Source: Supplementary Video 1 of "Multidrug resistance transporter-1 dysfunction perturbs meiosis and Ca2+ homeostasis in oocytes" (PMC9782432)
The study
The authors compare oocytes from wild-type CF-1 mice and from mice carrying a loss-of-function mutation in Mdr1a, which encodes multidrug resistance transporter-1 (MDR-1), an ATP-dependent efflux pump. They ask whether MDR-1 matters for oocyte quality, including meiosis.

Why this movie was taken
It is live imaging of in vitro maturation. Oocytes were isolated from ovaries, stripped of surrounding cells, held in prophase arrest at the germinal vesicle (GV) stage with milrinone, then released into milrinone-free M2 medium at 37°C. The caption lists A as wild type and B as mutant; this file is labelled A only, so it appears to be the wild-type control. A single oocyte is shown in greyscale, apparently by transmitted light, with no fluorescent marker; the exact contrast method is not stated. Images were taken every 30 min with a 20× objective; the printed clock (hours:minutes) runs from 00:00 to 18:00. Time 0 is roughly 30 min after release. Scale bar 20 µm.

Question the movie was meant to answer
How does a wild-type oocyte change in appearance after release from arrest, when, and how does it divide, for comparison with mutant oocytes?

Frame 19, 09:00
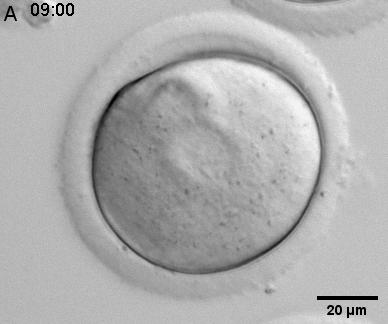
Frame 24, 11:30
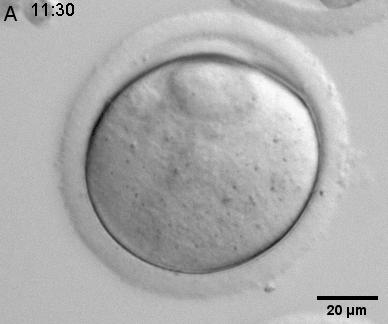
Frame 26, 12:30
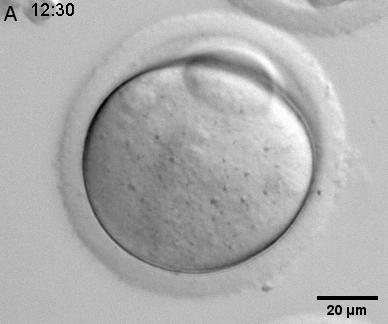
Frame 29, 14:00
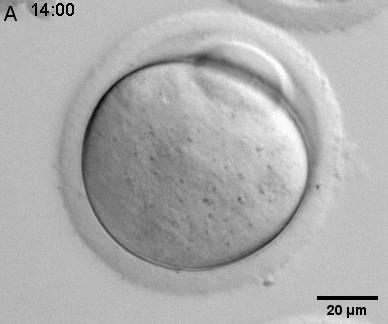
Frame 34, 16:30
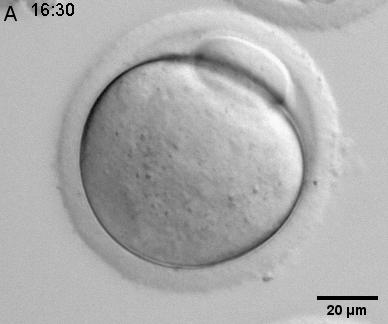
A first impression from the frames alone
The polar body travels far around the egg while deep cytoplasm hardly turns. Seen: the polar body's direction from the egg centre swings by roughly 50-60 degrees in projection between about 09:30 and 16:00 (my estimate by eye), fastest between 10:00 and 12:30, and it comes into profile. From about 11:30, when deep granules can be followed, a compact granule cluster on the far flank keeps nearly the same position relative to the egg centre while the polar body moves on. Whole-egg rotation therefore cannot explain all of the later movement. Inference: either the polar body slides over the egg on a loosened contact, or a cortical shell turns over a slower interior. Established knowledge: in eggs, a polar body can lie away from the metaphase II spindle, which makes it an unreliable landmark. The movie may catch that separation arising within hours of extrusion.

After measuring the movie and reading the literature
Polar body shifts while egg interior barely turns
In the one wild-type mouse egg filmed (1 of 1), the newly made polar body shifted about 45 degrees around the egg in about three and a half hours, as seen in projection, while the visible granules inside turned only about 5 degrees on average; a partial roll of the egg out of the image plane cannot be ruled out, and the spindle was not visible.

Two tests this claim needs cannot be run here: there is no z-stack, so an out-of-plane roll is judged only indirectly, and there is no spindle or membrane marker. Everything below is one wild-type oocyte (1 of 1).

After a mouse oocyte pinches off its first polar body, that small cell is often used as a pointer to the spindle. In this movie the pointer moves. At 09:30 it overlies the egg at upper left; by 13:00 it lies almost in profile at upper right. Its projected midpoint goes from about 107° to 66°, then only to 60° by 16:30 (by eye). An automatic measure confirms the end of the movement from 12:00 on. The reader's size and peak timing hold; the late part is small and includes spreading.

Does the egg turn with it? Block matching, which recovers synthetic rotations of 2-8°, finds an interior mean of 5° in plane by 12:30. The reader's cluster is not fixed: it turns about 13° in the same direction. Flow is uneven, larger on the right than the left. A simple in-plane turn of the visible interior is excluded.

A roll out of the plane is harder to exclude. Some rigid rolls that carry the body along its 11:00-12:30 path match the cluster's in-plane path to 0.4-2 px, but they push it about 6 µm or more out of focus. Yet 79% of right-flank blocks are still confidently matched over those 90 min. That favours relative motion. Against it, centre and left blocks match too poorly to test, the interior also shifts leftward as a partial roll could cause, and depth of field is unmeasured. A turning cortical shell is not favoured: granules about 5-9 µm below the surface do not turn together.

The other movie is a mutant that divided symmetrically, so it is only an analogue. Its contact plane turned 19° from 09:30 while the two interiors turned about 1° and 8°; before that, one interior did turn with it.

The source paper does not mention the movement. The general fact is known: in human oocytes the polar body-spindle angle starts to grow after about two hours (PMC9820079), and the two move relative to each other after thawing (PMC3353562).

Conclusion: the displacement is seen; most likely (about 65%) the polar body shifts over an egg that does not turn as a block, with rolling the main rival (about 20%). Cause, contact and spindle separation are untested. It is a new case of a known kind.

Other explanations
1) Whole-egg rigid or partial rolling inside the zona, axis near the image plane: about 20%. For: in-plane fits of 0.4-2 px, same sense of granule turning on the right, leftward granule shift. Against: the right flank should leave focus by about 6 µm or more, yet it is the best-matched region. That region is also best matched when the PB is still, so contrast helps it. A purely in-plane turn of the visible interior is excluded. The reader's argument, that a nearly still cluster excludes rotation, is not sufficient as stated. 
2) Cortical shell turning over a slower interior: about 8%. Granules about 5-9 µm below the surface show no common turn: right -8 to -10°, bottom and left near 0 where matches are good. A thinner shell or the membrane alone is untested.
3) Artefact (drift, centre fit, by-eye edges, spreading): about 5% for the main swing; spreading explains part of the last few degrees.
4) Streaming or deformation as the PB wedges in: likely contributes to the right-flank flow; does not by itself explain the PB path. Remaining 2% other.

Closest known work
Nearest: PMC9820079 (opened): in human MII oocytes the PB-spindle angle 'began to increase approximately after two hours' when initially close. Same: separation arising within hours. Differs: human, spindle imaged, no continuous movie, no cytoplasmic reference. Left as new: a continuous 30-min path of a mouse first PB against internal granules, n = 1, without a visible spindle.
PMC3353562 (opened): in 94 of 177 thawed human oocytes (53.1%) the spindle reappears elsewhere relative to the PB; 'the spindle and the polar body move relative to each other'. Differs: freeze-thaw.
PMC11645447 (opened): human spindle-PB position classes; cites Hardarson 2000 (spindle not predicted by first PB) and Taylor 2008 (denuding effect), neither opened.
PMC9337984 (opened): mouse second PB may move from its original site near first cleavage. Differs: second PB, later stage.
PMC6168559 (opened): live mouse MI anaphase and extrusion; passages read do not follow the PB afterwards.
No paper found tracking mouse first PB against granules (titles and abstracts only).

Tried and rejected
Still cluster as proof against rotation: rejected; it turns about 13° and a 3D roll can mimic its path. Whole-section correlation decay as roll test: indecisive; matches are no worse while the PB moves (0.62-0.70) than later (0.53-0.59), but right-flank blocks are always best. Confident-match map by position: informative only on the right; left and centre too poor. Automatic crescent before fr 25: fails. Threshold segmentation of movie 2: failed, replaced by notch detection. Small-search zona matching saturated, replaced by sequential tracking. First flow search was ±8 px; repeated with ±16 px and synthetic positives. Finding the MII spindle from clear zones: not possible without a marker.

